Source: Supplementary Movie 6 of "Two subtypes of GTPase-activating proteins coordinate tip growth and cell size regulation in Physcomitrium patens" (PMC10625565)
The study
The authors tag, delete and overexpress regulators of ROP GTPases in living moss protonemata (filaments of tip-growing cells that also form side branches), to ask how polar membrane domains are set up. RopGEFs switch ROPs on; RopGAPs switch them off.

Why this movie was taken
It is part of the basic description of where and when these regulators are found at the membrane. It films a branching subapical cell and the basal part of the neighbouring tip cell, with no drug treatment mentioned. Three stacked panels show the same field: top, PpRopGAP1-mNG (mNeonGreen, green); middle, PpRopGEF4-mCherry (magenta); bottom, merge. Both tags are on the endogenous proteins. White arrows point to the basal membrane of the tip cell. The bright bodies inside the cells are not identified by the paper. Spinning-disk confocal, one image every 2 min; the printed clock runs from 0 to 84 min. Scale bar 10 µm.

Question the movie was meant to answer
Where at the membrane are the two proteins found in these cells, does this change over time, and how do the two compare?

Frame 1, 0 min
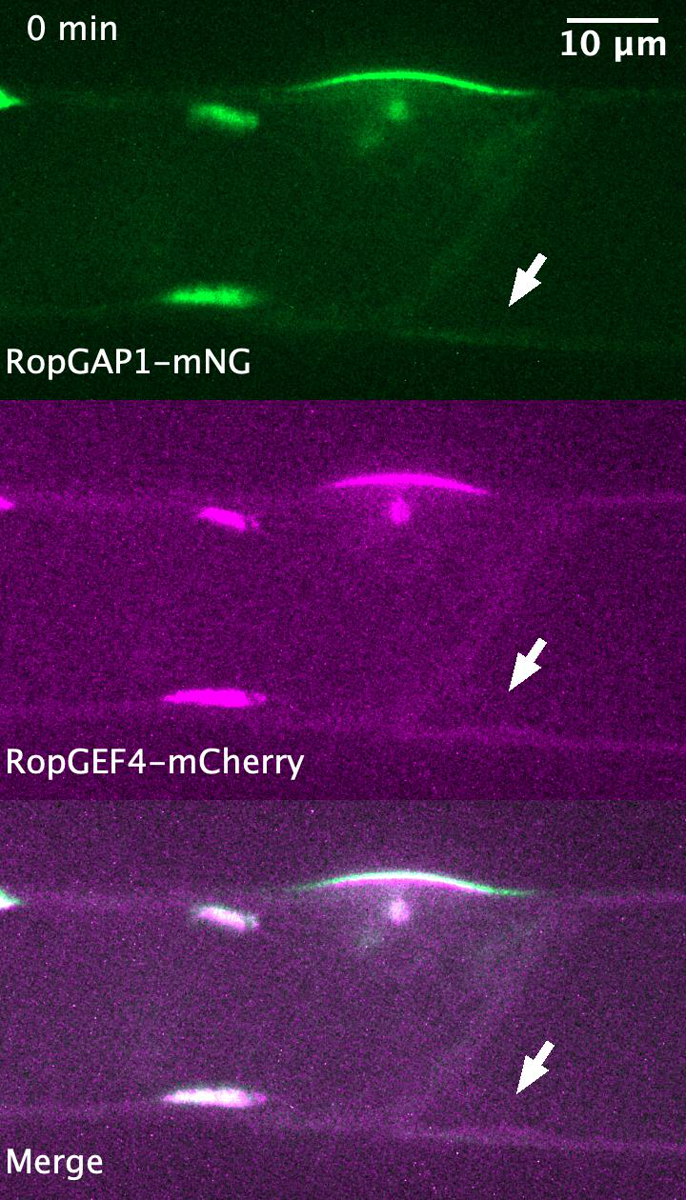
The filament pairs a subapical cell, which is starting a side branch, with the tip cell beyond their slanted cross wall. Both depend on ROP GTPases, membrane switches that in tip-growing plant cells direct actin and secretion to a chosen patch of cortex. RopGEFs load ROP with GTP, and RopGAPs speed its return to the inactive state, so their relative positions should help decide where ROP activity builds up and where it stops. With both proteins tagged at their own genes, the movie asks whether they share membrane domains, and whether those domains change in the branching cell and at the tip cell's base.

The subapical cell has already chosen its branch site: its side wall, near the cross wall, bows out slightly, and both regulators are concentrated there. RopGEF4 occupies the central cap, roughly 18 µm along the membrane, while RopGAP1 covers the same cap and tapers further down both flanks, to about 26 µm. That fits a GEF-rich activating core with a GAP that could restrain its edges, though ROP activity itself is not shown. The cross wall carries only faint signal, and the tip cell's basal membrane at the arrows has no clear patch of either protein. The internal bodies, bright in both channels, may be autofluorescent, so I would not count them as regulator pools.

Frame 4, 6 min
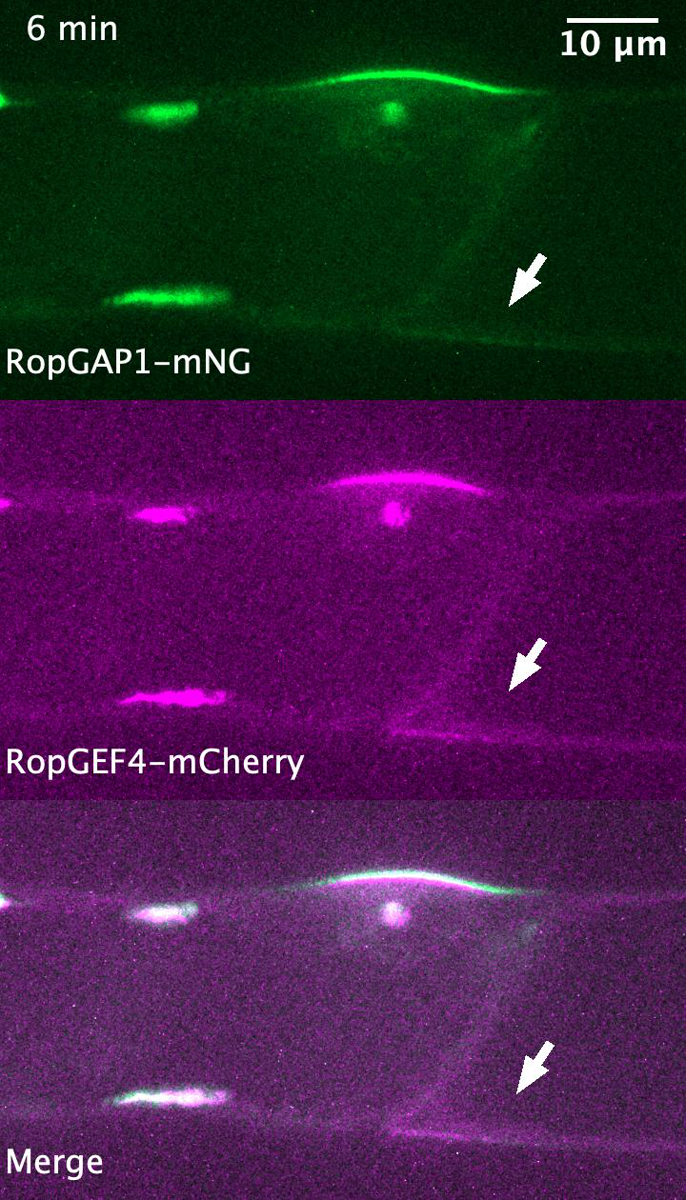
The tip cell seems to be starting to gather RopGEF4 at its base. Over these 6 min a thin line of RopGEF4 builds up gradually along the basal side membrane, strongest at the sharp corner where the cross wall meets the side wall and fading toward the arrow. RopGAP1 stays faint there and gains much less, so the GEF may be arriving without a matching rise in GAP, which could favour local ROP activation. The signal is still weak, and a small focus shift could contribute, since the cross wall also looks slightly clearer.

The subapical cell's branch domain holds steady, with RopGAP1 still extending past the RopGEF4 cap and no measurable outgrowth. The site is therefore stable at this timescale, even if its proteins exchange. The two elongated internal bodies slide about 4–7 µm away from the cross wall, together in both channels, as mobile organelles would, which supports keeping them separate from the membrane pools.

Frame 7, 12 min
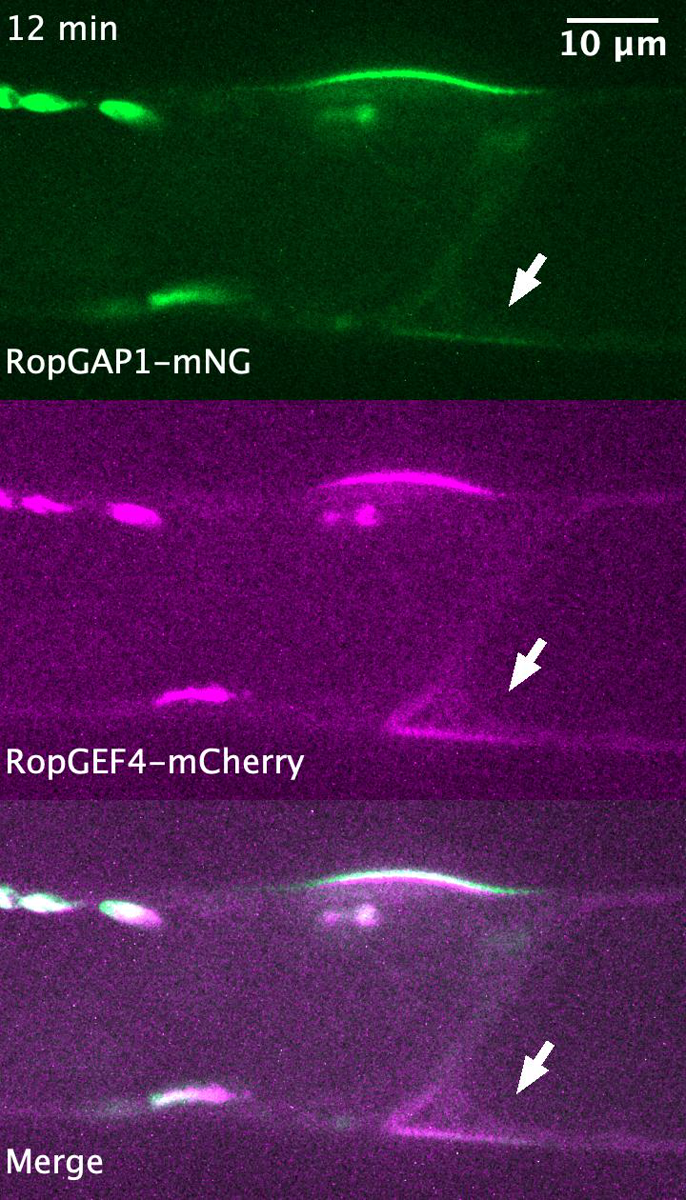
The tip cell is building a RopGEF4 domain at its base, which strengthens the earlier reading. RopGEF4 brightens steadily at the sharp basal corner and now runs both along the side membrane toward the arrow and roughly 8 µm up the cross wall, forming a continuous V. Two apposed membranes lie in that wall, but continuity with the side membrane suggests the tip cell's own. A focus shift alone is unlikely, because the branch cap barely changes while the corner gains signal.

RopGAP1 is also becoming clearer, but only as a thin, weak line along the side membrane, with little at the corner where RopGEF4 peaks. GEF recruitment therefore seems to lead, perhaps through local positive feedback, with GAP following once some ROP is active; this movie shows neither mechanism.

The subapical cell keeps its branch domain, with RopGAP1 still reaching beyond RopGEF4 and no clear outgrowth. The internal bodies now drift in opposite directions, so they move independently of the membrane domains.

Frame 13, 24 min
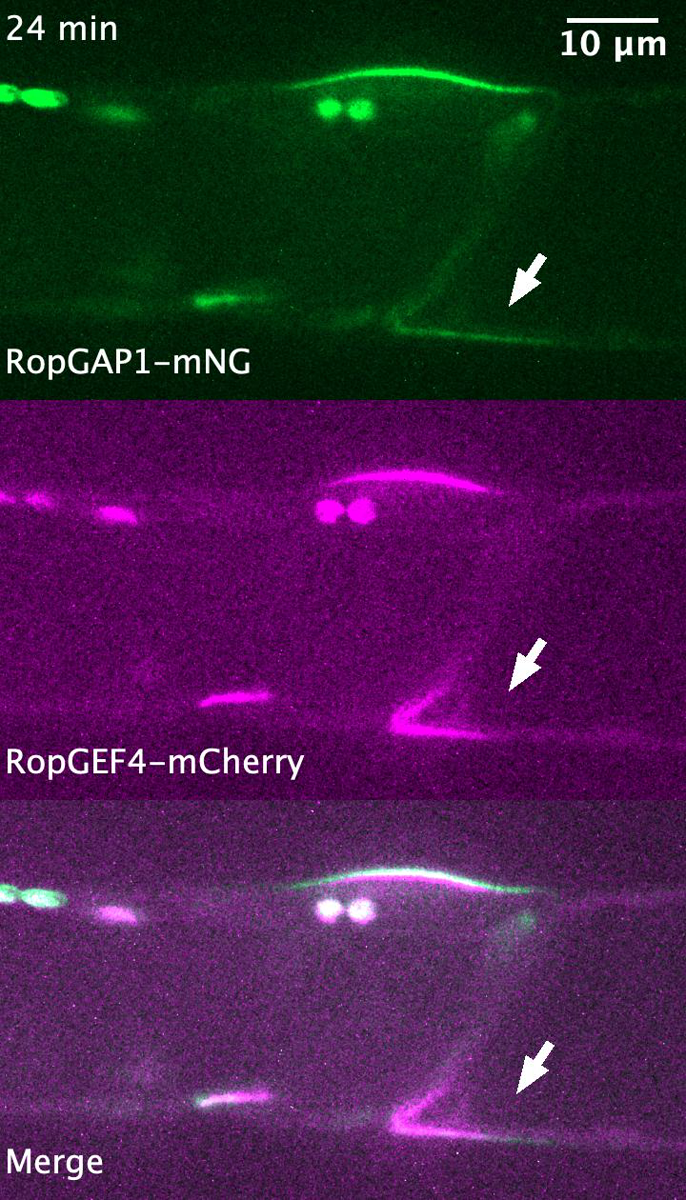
The tip cell is concentrating its basal RopGEF4 into a tighter corner domain. RopGEF4 keeps brightening at the corner and on the adjoining cross wall, while its side-membrane arm shortens from about 15 to 11 µm, leaving only weak signal nearer the arrow. Gain at one end with loss at the other suggests redistribution, probably by positive feedback that competes for a limited GEF pool, though the movie does not trace molecules.

RopGAP1 is sharpening too, as a thin line that now reaches the corner and continues along the side membrane past the strong RopGEF4, to about 17 µm. The base is therefore coming to resemble the branch site, with a GEF-rich core and GAP reaching further out, although RopGAP1 is much weaker here. The GAP could confine ROP activity to the corner, but that is untested.

The branch domain keeps its layout, without clear outgrowth. The paired bodies beneath it brighten abruptly in both channels late on, most likely by moving into focus.

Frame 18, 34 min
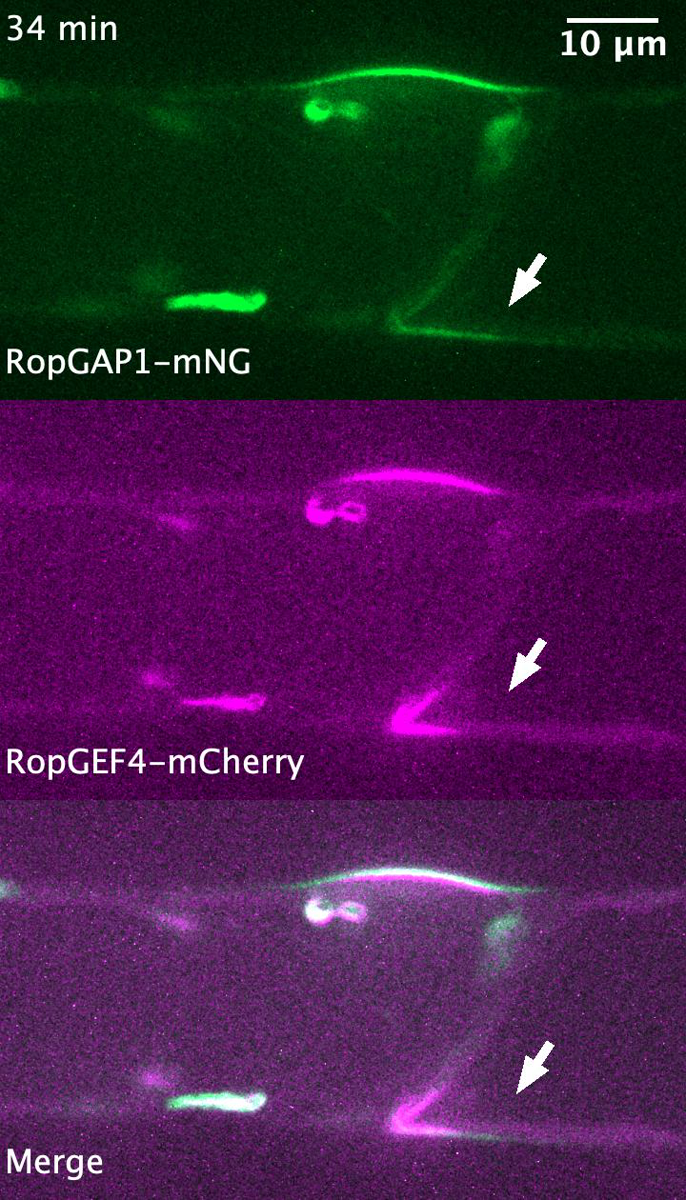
The tip cell keeps compacting its basal RopGEF4 while RopGAP1 builds up behind it. The strong part of RopGEF4's side-membrane arm shortens gradually from about 11 to 7–8 µm, whereas the corner stays intense and the cross-wall arm keeps its length. Loss at one edge with a bright core fits continued focusing, as expected if clustered GEF recruits more GEF or RopGAP1 trims the margin; simple loss from the flank would look similar, and the corner is too bright in this display to show whether it gains.

RopGAP1 rises by roughly 40% along the first 7 µm from the corner, without its line becoming wider, so this is accumulation rather than a focus change. Its outer stretch fades at the same time, beyond about 13 µm, so RopGAP1 is concentrating toward the corner too, yet it still reaches past RopGEF4. Late GAP recruitment into a GEF-rich site would be expected if RopGAP1 binds ROP once it is active: RopGAPs carry a CRIB domain [PMC6322563], a motif that binds GTP-loaded Rho proteins. Active ROP is not imaged here.

The subapical cell's branch domain keeps its size and shape, so focusing is specific to the newer basal site. The paired bodies below it turn ring-like in both channels, which suggests rim-rich compartments or a changing focal section rather than regulator recruitment.

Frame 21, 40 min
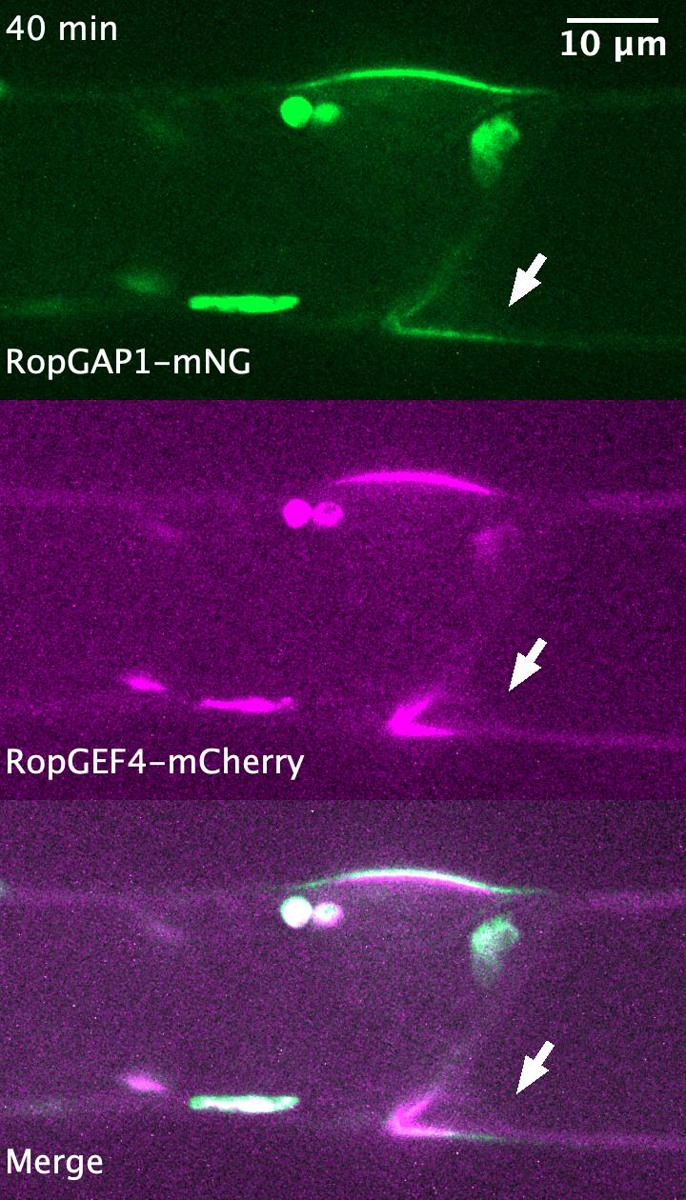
The tip cell's two basal regulators are now out of step: RopGEF4 holds while RopGAP1 keeps accumulating. RopGEF4 stays intense at the corner, with its side-membrane arm still about 7 µm long and no clear further retreat. RopGAP1 gains about another fifth along the same stretch and thickens on the lower cross wall too, so it now outlines the same V, with its side line still extending beyond strong RopGEF4. The GEF has therefore stopped spreading while GAP is still arriving, as delayed negative feedback would predict, although the images cannot reveal protein turnover or ROP activity.

The subapical cell keeps its GEF-rich cap and wider GAP flanks, without measurable bulging, so polarity is being maintained without visible outgrowth.

The larger ring-like body beneath the branch site fills in within about 2 min, which favours a changing focal section over a lasting rim structure. The body near the upper cross wall brightens mainly in the RopGAP1 channel, while another deeper in the cell is stronger in the RopGEF4 channel. These bodies therefore differ in their signal ratios, refining my earlier description of them as bright in both; their identity remains unknown.

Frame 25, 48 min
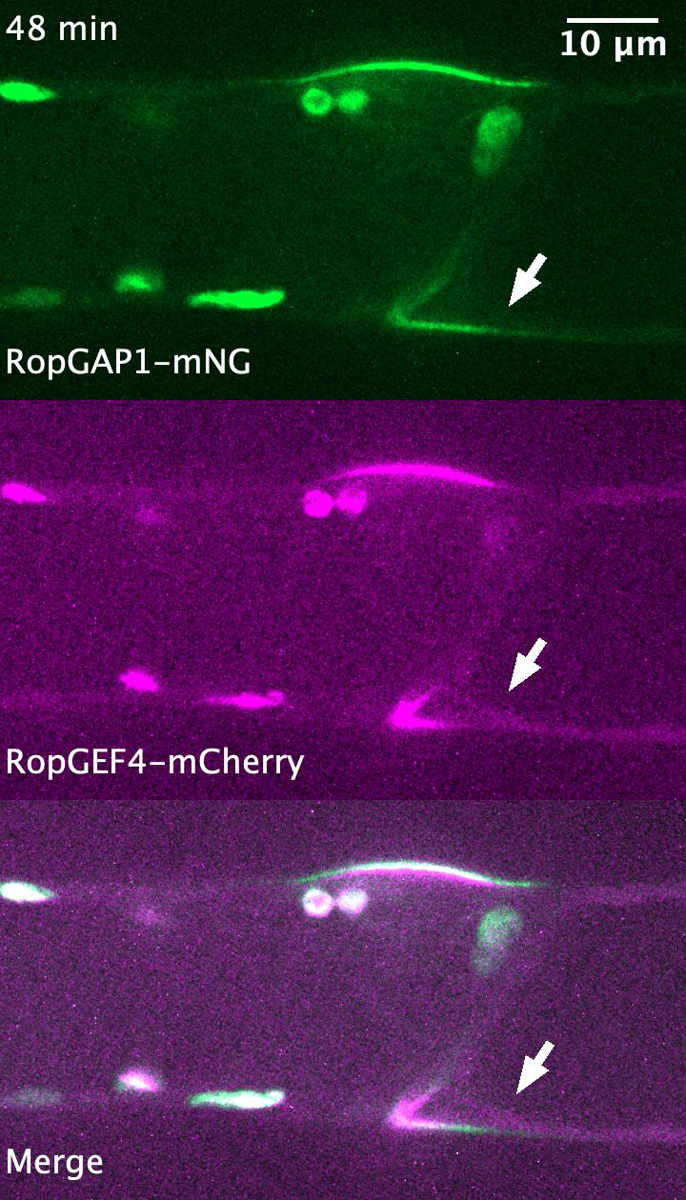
The tip cell's basal domain is changing hands, with RopGEF4 slowly contracting while RopGAP1 strengthens. The area of intense RopGEF4 shrinks steadily by about a quarter over these 8 min, through shorter arms on both the side membrane and the cross wall, although the corner itself stays bright. RopGAP1 rises by nearly another fifth along the side membrane and keeps reaching beyond strong RopGEF4 toward the arrow. Opposite trends in one place argue against bleaching or defocus and fit a GAP that is beginning to wear down the site, but GEF could also be leaving for reasons unrelated to RopGAP1. Faint RopGEF4-channel signal also appears in the wedge inside the corner; it may be cytoplasm gathering against the membrane, and is too weak to call a new pool.

The subapical cell keeps its cap and wider RopGAP1 flanks. The whole filament shifts by just under 1 µm, without measurable change in the bulge relative to the side wall.

The paired bodies drift gradually about 2 µm toward the cross wall, and the larger looks ring-like again. The deeper body that was stronger in the RopGEF4 channel is now bright in RopGAP1's too, so my earlier reading of fixed signal ratios was too firm; focus or orientation probably contributes.

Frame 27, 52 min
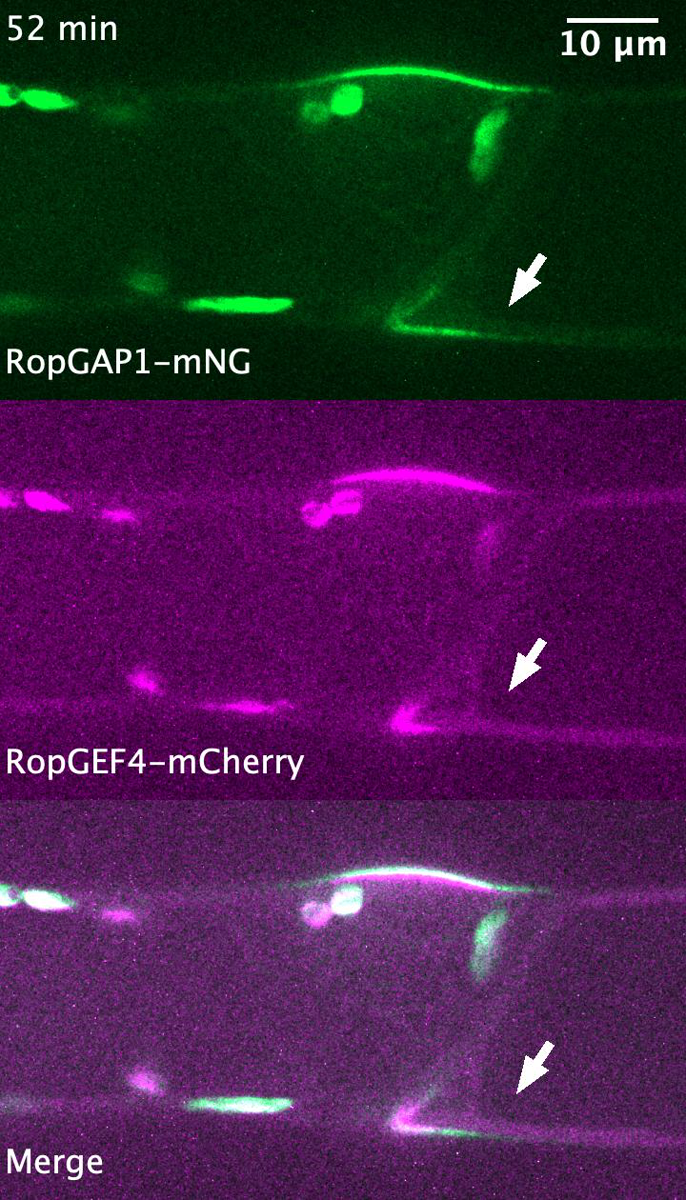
The tip cell's RopGEF4 keeps withdrawing into the corner. The intense area loses more than another quarter in 4 min, faster than before, and the side-membrane arm shortens to about 5–6 µm while the cross-wall arm draws in as well. This continues one steady trend, so recruitment is probably falling behind loss.

RopGAP1 does not follow it down. Its line stays as bright as at 48 min or slightly brighter along the first 7 µm, fading only further toward the arrow, and it still reaches past RopGEF4. The ratio at the corner is therefore shifting toward GAP, which would be expected to lower local ROP activity, though that is not imaged.

The subapical cell's branch domain keeps its RopGEF4 cap, wider RopGAP1 flanks and bulge, so the older site is still maintained without visible outgrowth.

The paired bodies dim and recover unequally in the two channels, and the deeper body that gained RopGAP1-channel signal at 48 min quickly loses it again. That transience fits rotation or movement through focus better than recruitment of either regulator.

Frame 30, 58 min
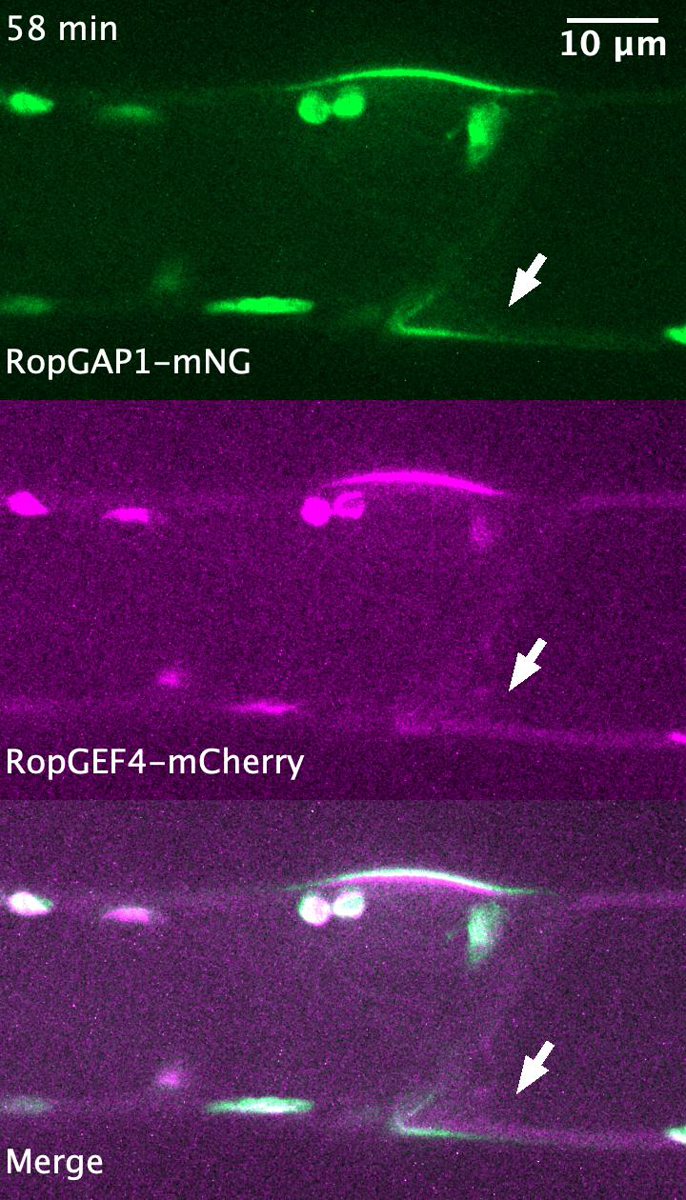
The tip cell is dismantling its basal RopGEF4 domain just as RopGAP1 there reaches its highest level. RopGEF4 drops at the corner by 54 min, dims further by 56 and leaves only a small, weak remnant at the apex of the corner by 58. RopGAP1 meanwhile stays as a sharp line around the corner and along the side membrane, at about six times its signal at the start of the movie. Its strength in the same place argues against focus loss. The RopGEF4 cap at the branch site stays bright, which argues against a cell-wide collapse or severe bleaching, although that cap is too bright in this display to reveal a small loss.

GEF therefore leads on departure as well as arrival, and RopGAP1 does not need concentrated RopGEF4 beside it to stay, at least for minutes. A GAP that peaks as GEF collapses is the order delayed negative feedback would give, with GAP lowering active ROP until GEF recruitment fails, but GEF release or degradation would look the same.

The subapical cell keeps its branch domain and bulge unchanged, so the two sites are controlled locally.

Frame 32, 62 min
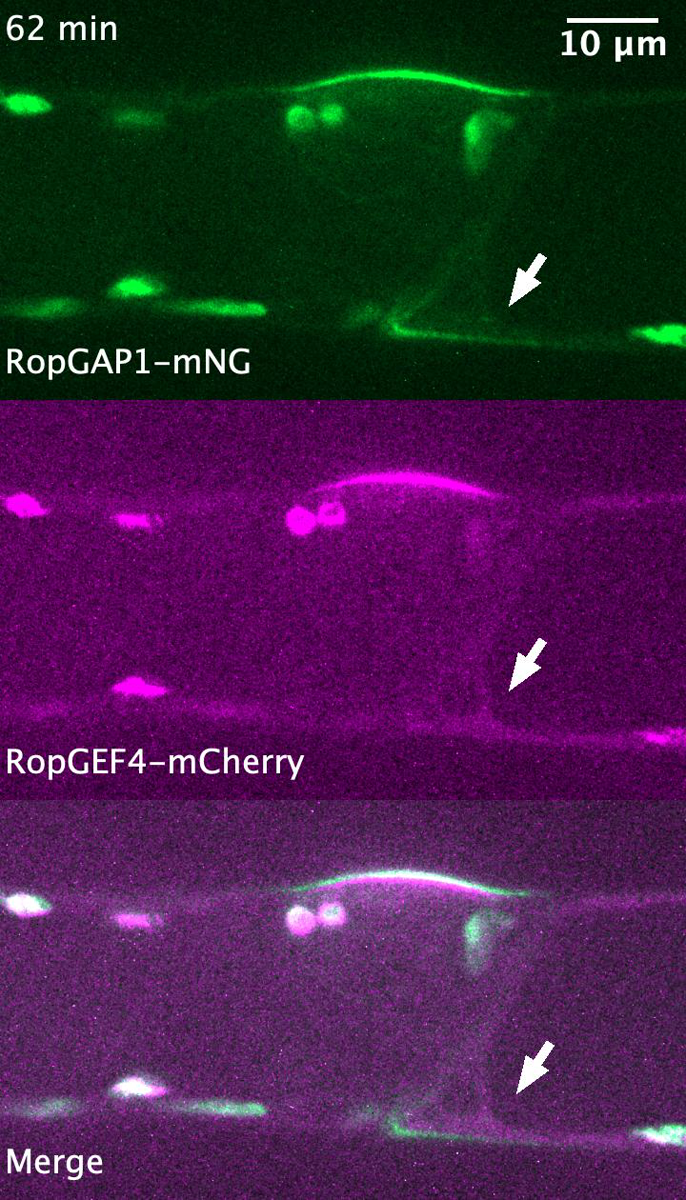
The tip cell has finished clearing its concentrated RopGEF4 from the base, and RopGAP1 is now starting to leave too. The corner shows no RopGEF4 peak from 60 min. RopGAP1 still traces a thin line around the corner and along the side membrane, but by 62 min the side line has lost about a third of its peak signal and the cross-wall arm is fainter as well. RopGAP1 at the branch site loses only a few per cent, so the loss is mainly local, and it begins within about 4 min of the RopGEF4 collapse. That timing would suit a GAP held partly by active ROP, which should run down once its activator has gone; active ROP is not imaged.

The leftover RopGEF4-channel signal forms a broad, diffuse band joined to a faint strand rising into the tip cell near the arrow. That looks more like cytoplasm around a vacuole than a membrane pool.

The subapical cell keeps its RopGEF4 cap, wider RopGAP1 flanks and unchanged bulge, confirming that the basal loss is local.

